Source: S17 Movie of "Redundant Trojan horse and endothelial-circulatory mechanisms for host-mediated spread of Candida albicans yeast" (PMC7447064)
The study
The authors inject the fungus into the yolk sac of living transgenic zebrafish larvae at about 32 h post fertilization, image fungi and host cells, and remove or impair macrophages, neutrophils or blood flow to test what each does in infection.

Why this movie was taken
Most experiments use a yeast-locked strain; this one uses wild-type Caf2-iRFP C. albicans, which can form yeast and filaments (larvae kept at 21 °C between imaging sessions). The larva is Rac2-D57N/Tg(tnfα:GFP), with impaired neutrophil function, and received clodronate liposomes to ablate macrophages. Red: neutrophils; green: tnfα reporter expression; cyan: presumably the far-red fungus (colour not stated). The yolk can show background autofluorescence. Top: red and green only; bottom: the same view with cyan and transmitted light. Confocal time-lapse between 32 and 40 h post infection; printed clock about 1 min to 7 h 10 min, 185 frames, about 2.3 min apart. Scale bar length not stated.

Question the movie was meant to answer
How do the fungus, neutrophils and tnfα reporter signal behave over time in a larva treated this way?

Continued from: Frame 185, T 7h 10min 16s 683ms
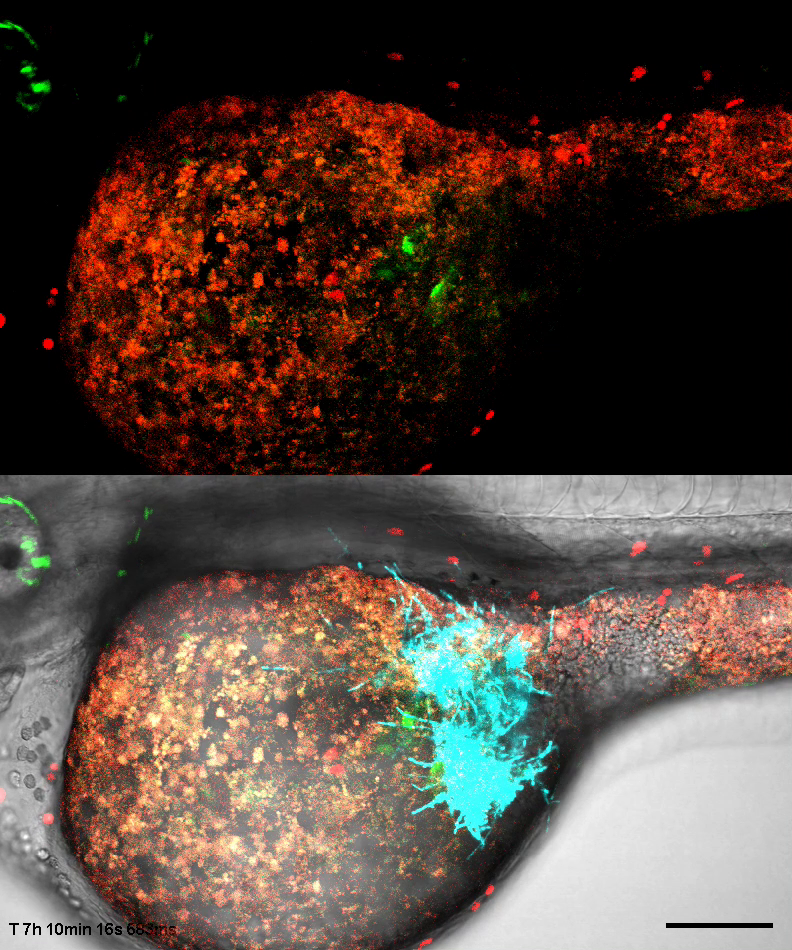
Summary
In this larva, *Candida albicans* in the yolk sac meets a weakened host: clodronate should have removed most macrophages, and dominant-negative Rac2 should impair neutrophils. At 1 min, the fungus is already a dense mass of hyphae. It keeps that general form through 7 h 10 min, but the bright area of its upper part falls by about half, in the first hour and again from about 3 h 30 min to 5 h 20 min, while the lower part loses about a fifth, late. The fungal signal also dims in the paper's companion movies, so bleaching or focus probably contributes.

Neutrophils still move. Some crawl along the anterior yolk margin, some pass along a line in the trunk in jumps that suggest a vessel, and pairs form and separate. They do not gather on the fungus; the pair anterior to it stays parked throughout, and a small one beside its dorsal hyphal tips since the start probably leaves at about 4 h 43 min. At about 5 h, another moves onto the tip of a dorsal hypha and stays to the end, about two hours, without visibly destroying it.

Two tnfα-expressing cells at the fungal border keep their signal; the upper one shifts dorsally by about a quarter of the scale bar. A third, farther anterior, breaks up or leaves focus at about 1 h 13 min. The faint filaments over the dorsal tissue at the end lie where similar ones lay at 1 min, so refocusing is likelier than new growth.

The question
The movie answers partly. Behaviour is clear: the fungus stays filamentous and is not cleared, neutrophils move without accumulating, and tnfα reporter expression remains confined to a few cells near the fungus. The frames at 1 min, 1 h 48 min, 4 h 29 min and 7 h 10 min show this persistence, and 6 h 9 min shows a neutrophil at a hyphal tip without an evident kill.

The companion larva of the same line with control liposomes (S16 Movie) behaves differently: tnfα-positive area near its hyphae grows more than fourfold, and more neutrophils come close. That points to macrophage loss, rather than impaired Rac2 alone, behind the quiet response, but it is one larva against another. Macrophage loss itself is not shown, the tnfα-expressing cells are unidentified, and stable GFP cannot show ongoing transcription. Slow growth or events before 32 h are not excluded.

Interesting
1. One hypha at the posterior-dorsal edge may extend. Its tip advances toward the yolk extension by roughly a quarter of the scale bar over the recording, while neighbouring neutrophils drift the other way. Its proximal part fades and the yolk surface beneath reshapes, so displacement of the whole filament could contribute. Confidence is moderate; three-dimensional tip tracking against tissue landmarks would test it.

2. At 1 min, small far-red spots dot the trunk and hold their places over the next several frames, so they are not noise. One overlaps a trunk neutrophil, but it stays behind when that neutrophil moves off within minutes, so it is not being carried. They could be disseminated yeast or debris. Confidence is low; optical sections and a fungal wall stain would help.

3. A cluster of rounded, unlabelled cells at the anterior yolk margin is already present at 1 min. The cells keep their places between successive frames, drift off the yolk edge and become easier to see by 7 h 10 min, so their number need not rise. They could be blood cells held where flow has slowed, or detached epithelial cells. An erythrocyte reporter and fast flow imaging, with uninfected controls, would distinguish them.

